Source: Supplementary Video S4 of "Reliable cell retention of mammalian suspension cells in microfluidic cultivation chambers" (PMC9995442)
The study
The authors grow Chinese hamster ovary suspension cells (CHO-K1) as monolayer microcolonies in PDMS-glass chambers fed by diffusion from perfused supply channels. They compare two chamber designs: an earlier one with open entrances (Design 1) and a new one with a PDMS barrier in the entrance (Design 2), and measure growth by colony and by single cell.

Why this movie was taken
It is one of a pair used to compare the designs. The file name gives no design; text order and the unobstructed entrances in the frames point to Design 1. Three chambers are shown side by side, probably the three replicate microcolonies. Phase contrast, 40x objective, no fluorescent marker, untreated cells, constant medium flow at 37 °C and 5% CO2. Chambers are about 200 x 200 µm and 10 µm high, with entrances at top and bottom. Images every 20 min; the printed clock runs from 00:00 to 100:00 (read as hours:minutes). Scale bar 30 µm.

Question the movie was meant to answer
How do the cells in each chamber behave over the cultivation, and how does their number change with time?

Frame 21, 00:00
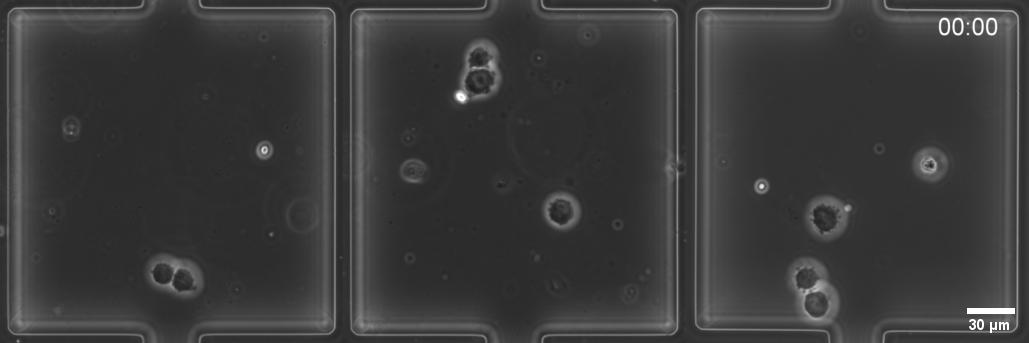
These are CHO-K1 cells adapted to suspension: they stay round instead of spreading on a substrate, and proliferate by growing in volume, dividing, and releasing two daughters. The 10 µm ceiling is lower than a typical rounded cell's diameter, so it probably flattens them slightly and keeps the colony one layer deep. Medium flows past the entrances, and nutrients and wastes exchange with the interior mainly by diffusion, so the cells should feel steady conditions without being swept along. Nothing is blocking the entrances, however, so cell number here will reflect division and death, plus any cells that leave or enter.

Each chamber now holds only a few founders. The left has one touching pair, the middle a pair and a single cell, and the right a pair beside the lower entrance and a single cell. These have dark, dense bodies with finely rough margins, probably microvilli or small surface protrusions, consistent with intact membranes. The pairs may be recent daughters or simply cells stuck together; one frame cannot tell. A further body in the right chamber has a shrunken, bright-rimmed core and may be a damaged or dying cell. The small bright spheres and faint rings are more likely debris or vesicles than founders. In other cultures CHO cells double roughly daily, so 100 hours allows several generations.

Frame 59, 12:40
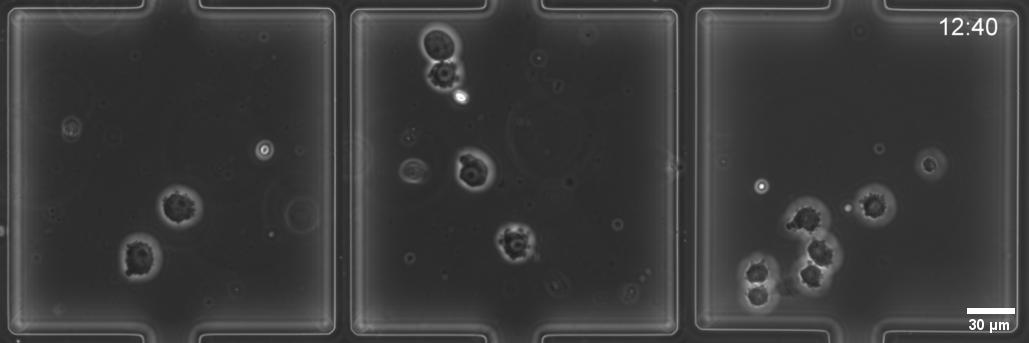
The founders have entered the growth-and-division cycle, but out of step with one another. In the right chamber, the single founder enlarged and lost its rough margin by 01:40, then appeared as two smaller touching cells by 02:20. The two former pair members became similarly large and smooth by 08:20, and by 10:40 the chamber held six cells instead of three. This smoothing probably reflects mitotic rounding, when the actin cortex tightens; daughters become rough again. Their close timing suggests sisters.

The middle chamber rose from three to four by 03:40, when the smooth lower cell of the upper pair became two. One of those cells then probably moved down beside the lone founder. The left pair only separated and enlarged, consistent with recent daughters still growing.

Cells wander in different directions, which argues against simple sweeping by flow. The lone middle founder is rod-shaped at 00:20 and round again by 00:40, so brief amoeboid shape changes probably help it move. The suspected damaged cell stays put, shrinks and does not divide, strengthening that reading.

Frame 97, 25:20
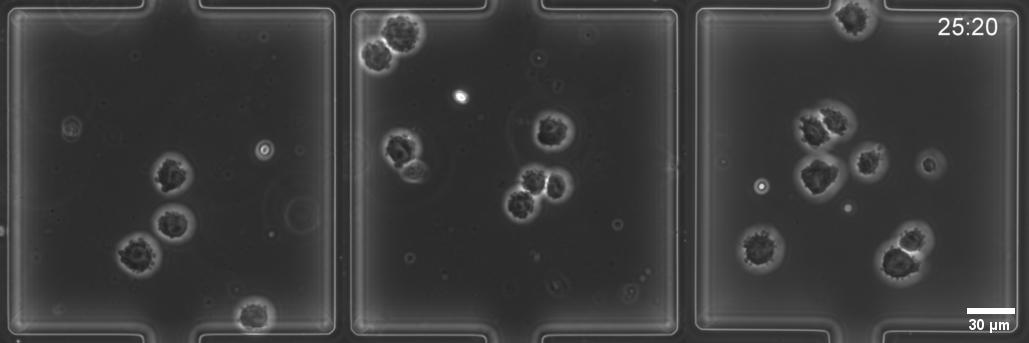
The colonies keep proliferating, and synchrony persists mainly between sisters, but one middle-chamber division fails. The left pair enlarged together and both cells divided between 15:00 and 17:00, giving four small daughters that separated and regrew. This supports their being sisters born near the start, with a cycle of roughly 15–17 hours. The right chamber rose from six cells to eight, excluding the shrunken body, which remains inert.

In the middle chamber, an upper cell about 20 µm across is smooth at 20:40–21:00, deeply lobed at 21:20 and an unequal touching pair from 21:40 to 22:20. By 22:40 one rough cell of about the original size lies there and the small partner is gone, so the daughters probably re-fused, leaving a binucleate cell, although nuclei are not visible. A neighbour stretches into a necked protrusion at 21:00 and by 21:20 is a compact cell with a small one beside it, probably pinched off. With two ordinary divisions, that chamber still rises from four cells to seven.

Cells roam between divisions while nearby debris stays put, suggesting active motility. One right-chamber cell now occupies the open upper entrance, where it could leave, so counts may not reflect division alone.

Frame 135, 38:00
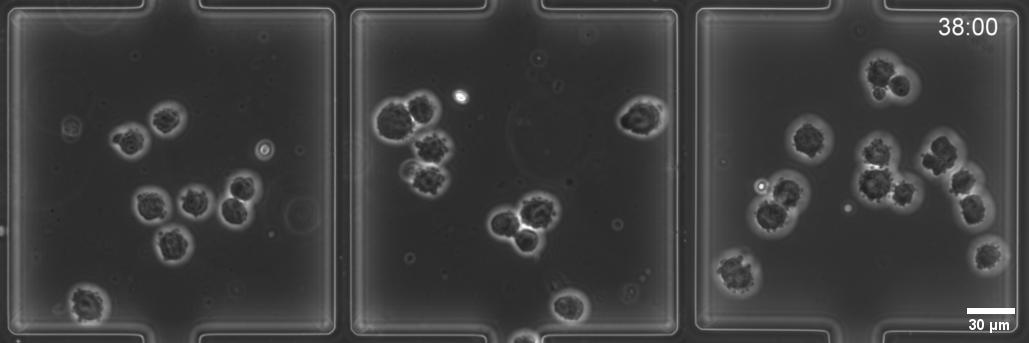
The colonies enter another round of division, but synchrony is loosening. In the left chamber all four cells divide, one after another, between 31:00 and 36:20, giving eight. Born within about two hours of each other, they now differ by about five, probably through ordinary variation in growth and G1 length. Each turns smooth before it becomes a small pair, reinforcing the mitotic-rounding reading. The middle chamber rises from seven to about ten, including one cell at the lower entrance, and the right from eight to about 13.

The middle cell whose daughters re-fused grows to about 28 µm, becomes smooth at 36:40 and is an unequal pair by 37:40. This mitosis comes about 16 hours after the failed one, a normal interval, so the cell is large because it failed to divide, not because its cycle stalled. Extra centrosomes after failed cytokinesis could explain the unequal split, but spindles are not visible.

Contacts remain reversible: eleven right-chamber cells gathered by 36:00, then broke into smaller groups by 38:00, suggesting weak adhesion plus motility. The cell at the upper entrance probably moved back inside, as no loss appears in the count. The shrunken body seems to persist against a living neighbour, making that cell look lobed.

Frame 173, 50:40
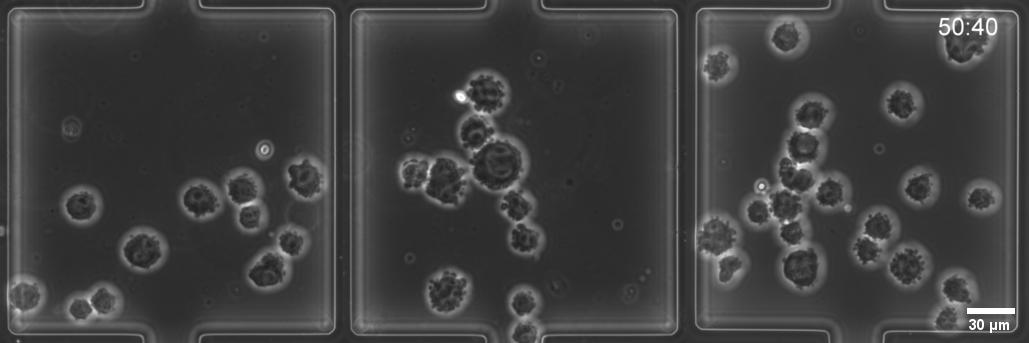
The colonies keep cycling, but their numbers now diverge. The right chamber climbs from about 13 cells to about 22, the left from eight to roughly 11, while the middle again holds about ten. Division is clearest in cells that lose their roughness first: one swollen right-chamber cell is smooth at 42:00–42:20 and two touching cells by 43:20, and a left-chamber cell smooth at 44:00 is a pair by 44:40.

The middle plateau includes divisions that reverse. One cell there is smooth at 45:40, two touching lobes with a bright cleft at 46:00, and a single rough cell again from 46:20, so its furrow probably regressed. Another pair, formed at 43:00, is by 48:20 one large two-lobed body, apparently through merging. Emigration adds to this: the cell in the lower entrance is gone by 40:00, and another there at 46:20 is gone by 46:40. Unseen moves between frames leave exact losses uncertain.

The oversized middle cell, the larger product of the unequal division at 37:40, regrows to about 30 µm without dividing, while neighbours stay nearer 20 µm. Thirteen hours is still within one cycle, so this is no sign of arrest. Clusters still form and loosen, so adhesion remains weak.

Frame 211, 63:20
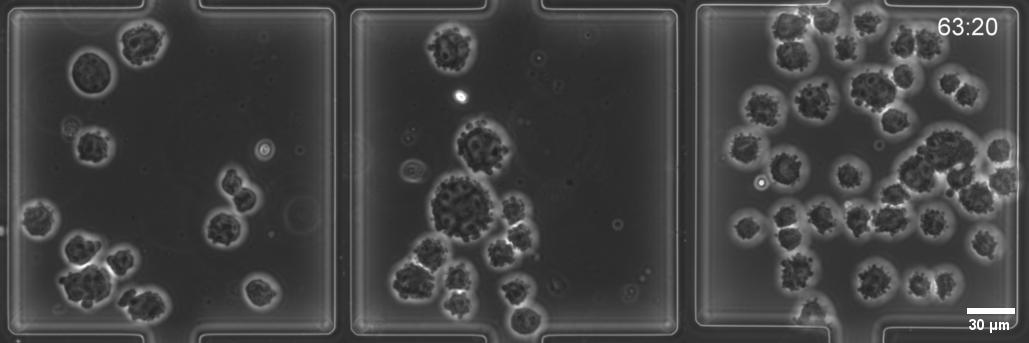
The three colonies are now growing at very different net rates. The right chamber rises from about 22 cells to about 37, a doubling time near 17 hours that fits the earlier sister-cycle estimate, so crowding is not visibly slowing it. The left gains only one or two cells, now about 12. The middle first drops from ten to eight by 52:40, a cell in the lower entrance at 52:00 having probably left, then recovers to about 12. Two smooth middle cells at 59:00 are replaced by four small ones by 61:20.

The middle giant enters mitosis but does not divide: it is smooth at 51:20–51:40, then rough and still single from 52:00. The attempt comes about 14 hours after its birth at 37:40, so its cycle runs on time while cytokinesis fails, probably raising its ploidy. It then swells to about 36 µm. The cell whose furrow regressed at 46:20 apparently becomes smooth at 61:20, about 15 hours later, and is an unequal pair by 62:00.

One left-chamber cell, smooth from 51:20 to 52:20, splits into five unequal bodies by 52:40, consistent with multipolar cytokinesis. Two remain by 54:40 and one cell of about 15 µm by 56:20, so fragments probably re-fused or were lost.

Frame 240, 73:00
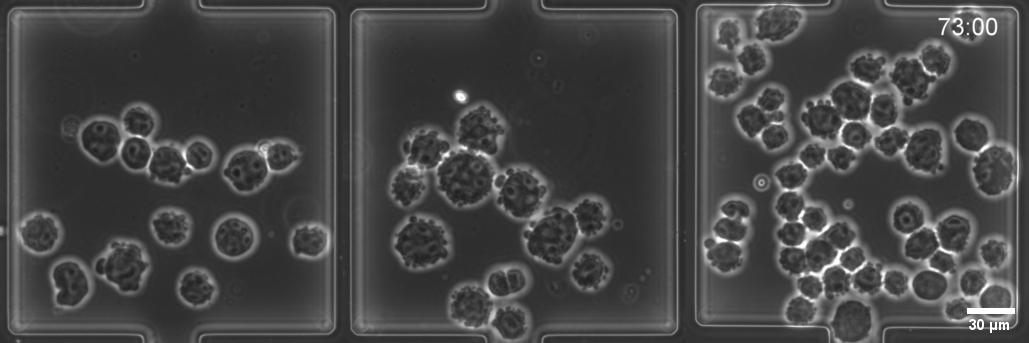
The middle-chamber giant divides in the mitosis after its failed one. It is smooth at 66:20 and bulges into an oval by 66:40; by 67:40 two touching, similarly sized cells, each about 27 µm across, lie in its place. This mitosis comes about 15 hours after the attempt at 51:20, a normal interval, so the giant was never arrested; it skipped one cytokinesis. It may carry extra genomes, but DNA content is not visible. Another very large neighbour there is smooth at 69:20–69:40 and two cells by 70:20.

One small middle-chamber cell divides by 66:20, but its daughters stay smooth, joined and ungrown through 73:00, suggesting incomplete abscission, arrest or injury. That chamber holds only 12–13 cells; one at the lower entrance at 66:40–68:00 is gone by 69:40, probably having left. The left chamber rises from 12 to about 14, its smooth cell having become a pair by 64:00.

The right climbs from about 37 to about 47, slower than its earlier 17-hour doubling. Cell loss through its entrances, slower cycling or failed divisions could each contribute. Its cells now touch in chains and clusters that still rearrange, so adhesion remains reversible.

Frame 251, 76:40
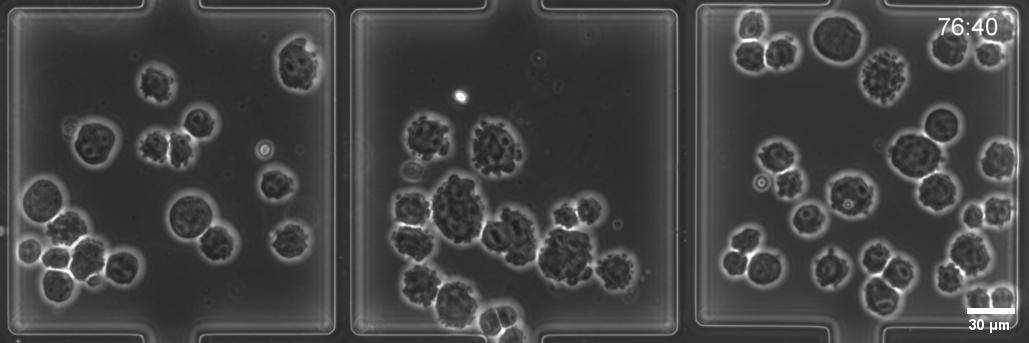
The right colony abruptly loses much of its population. It holds about 47 cells at 76:00 and 46 at 76:20 but only about 29 at 76:40, so nearly all the loss falls within a single 20-minute interval. In earlier, emptier chambers cells typically shifted about 7 µm in that time, so ordinary wandering could hardly clear the crowded centre. No burst remnants are left and the remaining cells look intact, so escape through the open entrances is far likelier than death. The exit itself was not captured. The other two chambers lose no comparable number, arguing against a flow pulse shared by all three; a local disturbance or loosely attached cells leaving together are possible. Net count here no longer measures proliferation.

Division continues meanwhile. A large middle-chamber cell is smooth at 73:40 and two touching cells by 74:20; another is smooth at 74:40 and a pair by 75:20; a third, smooth at 76:20, is two-lobed at 76:40. That colony reaches about 15. The left rises from 14 to about 17; a cell smooth at 73:20 gives an unequal pair by 74:00, and a large lobed cell rounds up at 75:00 but by 75:40 has broken into several irregular bodies, consistent with multipolar cytokinesis.

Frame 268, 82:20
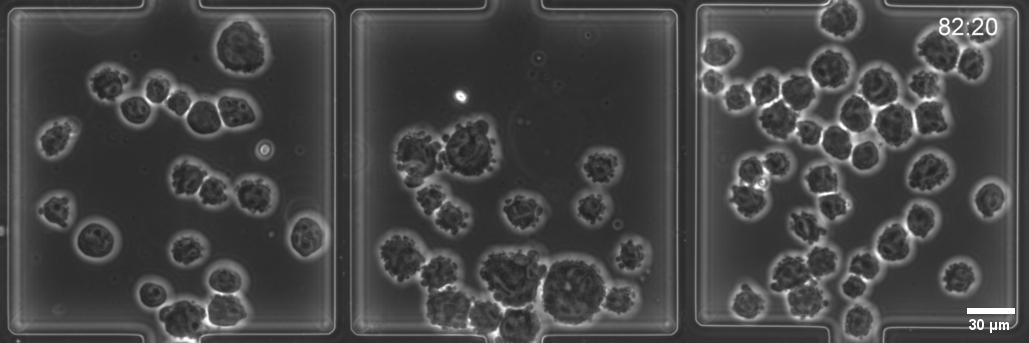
The right colony is regrowing after its sudden loss, from about 29 cells to about 37. That pace fits the earlier 17-hour doubling, although cells re-entering could contribute. Proliferation clearly survived the loss, which favours escape over toxicity or starvation. Two large smooth cells there at 80:20 are each replaced by a touching pair by 81:20, and another smooth cell at 81:20 is two still-smooth daughters by 82:20, consistent with mitotic rounding and cytokinesis. Cells now sit at both open entrances, so more could leave.

In the left chamber, three smooth cells become pairs at 77:20–77:40. The colony reaches roughly 20–22 but ends near 19; unseen exit is the likely reason.

The middle chamber also has three divisions, all completed between 77:20 and 77:40, yet rises only from about 15 to 16–17 cells. One reason is loss: the joined pair that never separated or regrew after 66:20 lies in the lower entrance at 79:00 and is gone by 79:20. The largest cell, probably one of the daughters born at 67:40, has grown from about 27 to 40 µm in under 15 hours. Roughly doubling its area within a cycle is normal growth, so it is large mainly because it was born large. Clusters keep rearranging, so crowding has not locked cells together.

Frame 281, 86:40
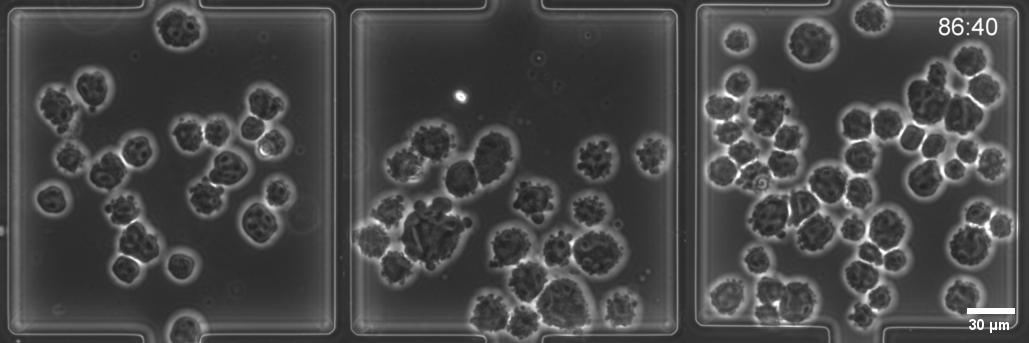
Division now raises the number of cells in all three chambers, and the slowest colony catches up as its oversized cells reach mitosis. The middle chamber's giant, about 42 µm across, becomes smooth at 83:00 and is two large cells by 83:40, roughly 15 hours after its birth at 67:40. Its two big upper cells, sisters born by 70:20, follow: one is smooth at 85:00–85:40 and a pair by 86:00, the other smooth at 85:40–86:20 and an unequal pair by 86:40. Their intervals are also about 15–16 hours, so these enlarged cells cycle at a normal pace and simply inherit their size. Two smaller neighbours divide by 85:40 as well, and that colony rises from 16–17 to about 20. The giant's sister, still undivided after 19 hours, does lag; it carries coarse lobes, probably blebs from weak cortical attachment.

The right colony grows from about 37 to 46–47, recovering its pre-loss size. This is somewhat faster than a 17-hour doubling, so clustered divisions, re-entry or counting error may contribute. Two smooth cells at 86:00 give way to several small cells nearby by 86:40. The left gains least, from 19 to about 21, with cells at both entrances.

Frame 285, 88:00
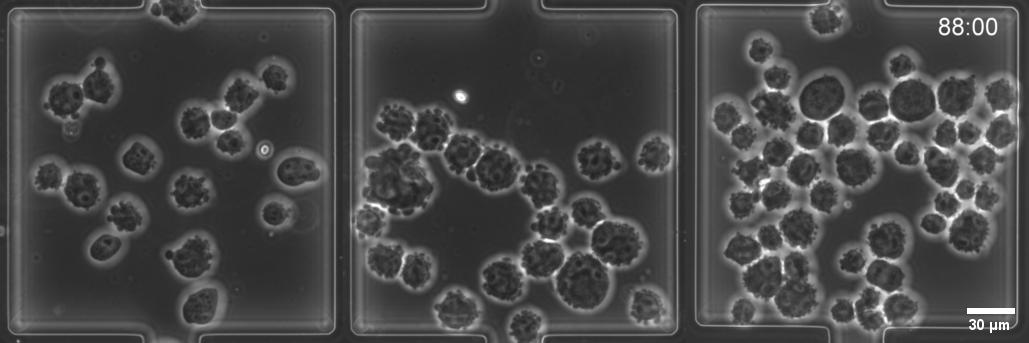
Division and loss now roughly balance: no colony gains cells over these 80 minutes. The left chamber falls from 21 to about 18 cells. It had a pair in the mouth of its lower entrance at 87:20, and one of the two cells there at 87:40 is gone by 88:00 without visible remnants, so stepwise escape is more likely than death. The middle stays near 20 and the right near 46–47.

The right colony is preparing more divisions: one of its large cells is smooth by 87:40 and another by 88:00, probably entering mitosis, but neither has divided. In the middle chamber, what appear to be the two smooth daughters from 86:40 regain rough margins by 87:20, consistent with mitotic exit and rebuilding of surface protrusions. They still differ in size, about 25 and 20 µm across, so that division was probably unequal. The lobed giant remains intact and undivided.

Middle-chamber cells have rearranged into a touching arc around an empty centre, so contacts are still reversible.

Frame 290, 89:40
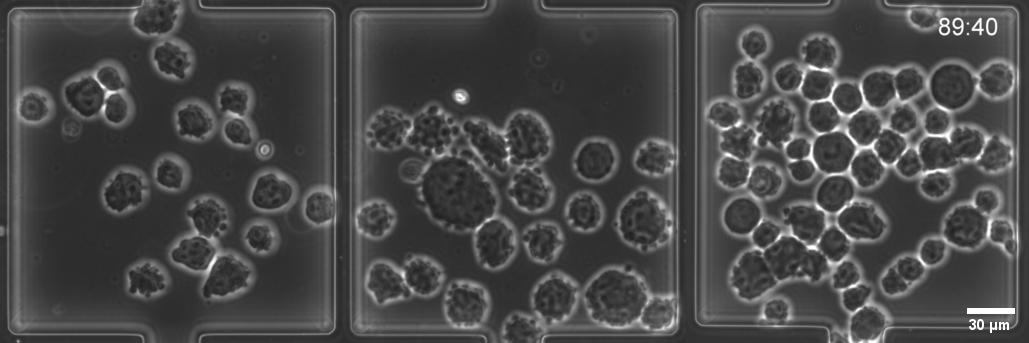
The right colony completes the divisions it was preparing and sends another group toward mitosis. Its two large smooth cells each give way to touching, smaller cells, one by 88:20 and the other by 88:40, and the second pair stays smooth at first, as expected just after cytokinesis. By 89:40 four other cells there are round and smooth, probably mitotic. The count edges up to about 48–49, with cells still at both open entrances.

In the left chamber, a cell smooth at 88:40 becomes two by 89:00. The total still ends near 18, because a cell in the lower entrance is gone by 89:20 and probably left.

The middle stays at 20. Its giant is strongly lobed at 88:40, then draws the lobes in and becomes a smoother oval nearly 50 µm long by 89:20. The cortex can therefore still contract and remodel, so the lobes were not lasting damage. Mitotic entry is likely, roughly 22 hours after this cell's birth at 67:40, so it is late, unlike its sister. It has not divided.

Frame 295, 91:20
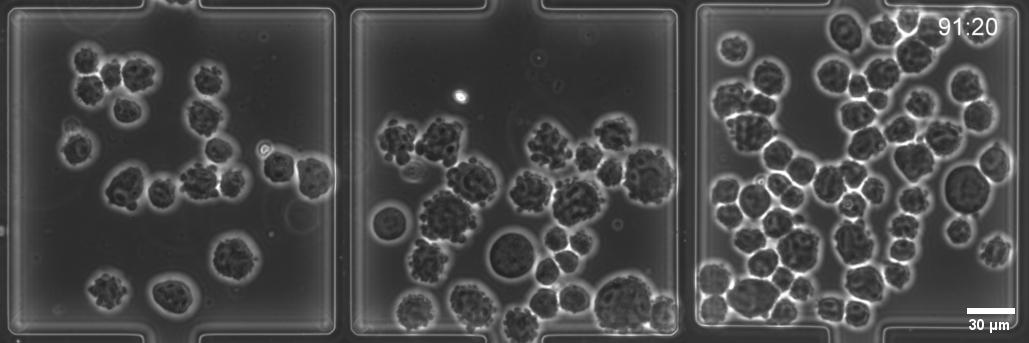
The colonies release a burst of divisions, and for once births outpace losses. In the right chamber, the largest smooth cell becomes two by 90:20, and most of the other smooth cells have also given way to smaller neighbours. That colony rises from about 48 to roughly 55–57 cells, more than those divisions alone explain, so unseen divisions, re-entry or counting error may contribute. A newly smooth giant there is probably next.

The middle chamber climbs from 20 to about 25. One smooth cell constricts at 90:00 and is two by 90:20; another follows by 90:40. The once-lobed giant, smooth since 89:20, is still smooth at 90:00, shows a rough margin and a bright central point at 90:20, and is two large touching cells by 90:40. Its smooth phase and timing fit an ordinary mitosis, with the margin roughening as the daughters separate. Another large cell stays smooth from 90:20 to 91:20, suggesting prolonged mitosis.

The left gains a division by 90:40 but stays near 18–19, with one cell now almost out of the upper entrance.

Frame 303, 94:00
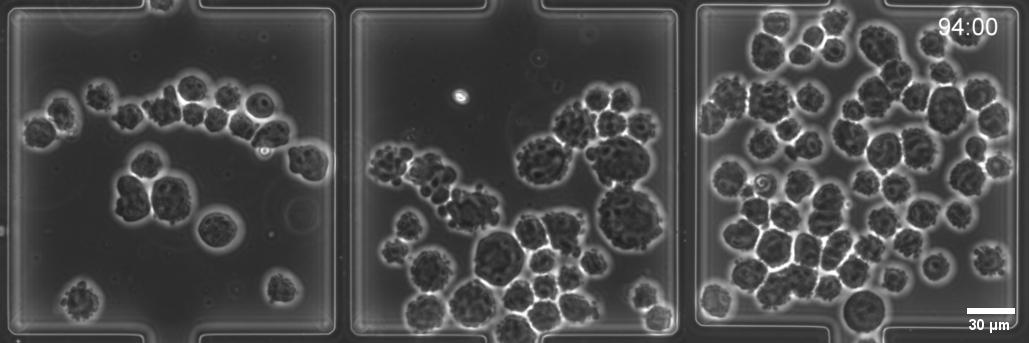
Division still outpaces loss, and a cell now visibly comes in through an open entrance. In the left chamber, the cell that seemed to be leaving, or another outside it, fills the upper entrance by 92:20, lies at its inner edge by 92:40 and is inside by 93:00. Immigration therefore adds to that colony, so its small rise from 18 to about 19–20 is not purely division.

The middle colony grows from about 25 to 28–30. Its smooth giant appears to have become a pair by 91:40, ending its prolonged mitosis, and the smaller smooth cell beside it also gives two cells. Another smooth cell is a pair by 93:00. The largest undivided cell, about 40 µm across and probably born at 83:40, shifts roughly 40 µm away from the lower corner between 92:40 and 94:00, so size does not prevent displacement, whether by motility or neighbours pushing. Some neighbours bleb coarsely.

The right reaches about 58–60. A temporary focus change exaggerates roughness there, so the fate of its smooth giant is unclear.

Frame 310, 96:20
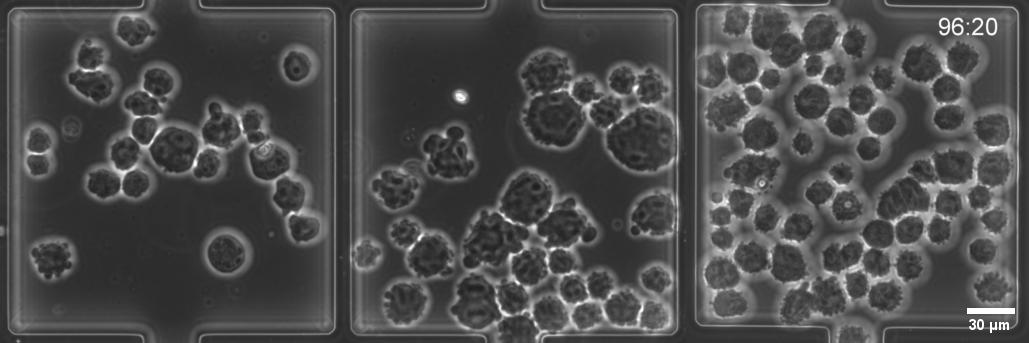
Division continues, but only the left colony clearly gains cells, rising from about 20 to 22. A cell there that is smooth at 95:40 is two small cells by 96:00, and a cell at its upper entrance is inside by 96:20, so immigration probably contributes again.

The right chamber catches one mitosis in detail. A large cell is round and smooth at 95:20 and 95:40, has a deep cleft at 96:00, probably as the actomyosin ring closes, and is replaced by two adjacent smooth cells at 96:20. It stays smooth while a focus shift roughens its neighbours, so the smoothing is real. Another smooth cell becomes a pair by 95:40, yet the count stays near 60; cells at the lower entrance suggest offsetting loss, though counting error is comparable.

The middle stays near 29. One smooth cell is two-lobed by 96:20, probably starting cytokinesis. The giant, just over 40 µm, reaches the side wall undivided, while several rough neighbours bleb coarsely but remain intact, so this is not evident death.

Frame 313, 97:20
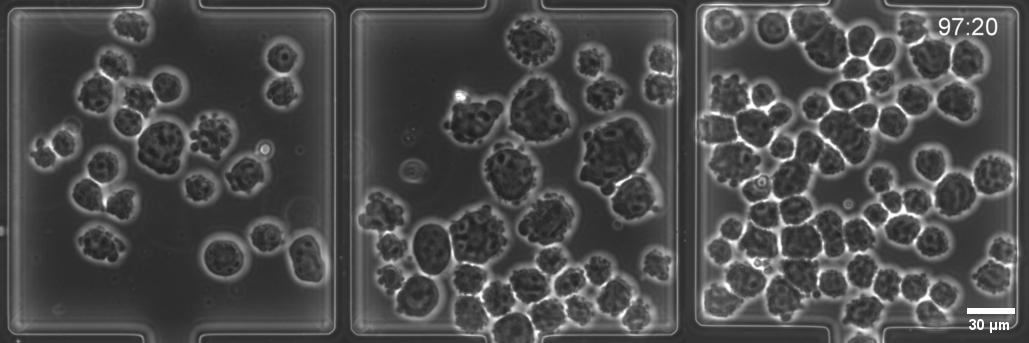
Births continue, but all three totals stay near their previous values: about 21 on the left, 29–30 in the middle and 60 on the right. In the right colony, a large cell that is round and smooth at 96:40 and 97:00 is apparently replaced by two smooth neighbours at 97:20, consistent with mitosis. A cell in its lower entrance reaches the inner edge and may be entering.

The middle chamber's two-lobed cell becomes two by 96:40, supporting the earlier reading of cytokinesis. An upper giant there instead looks smooth at 96:40, then turns rough and irregular without separating. The left colony's largest cell likewise stays smooth through 97:00, then becomes lobed but remains single. Smoothness is therefore not a sure sign of imminent division; delayed cytokinesis, mitotic exit without division or simple cortical remodelling are possible.

The middle's largest cell also remains undivided. In the right colony, cells flatten against neighbours while clusters rearrange, suggesting deformable cortices and still-reversible adhesion.

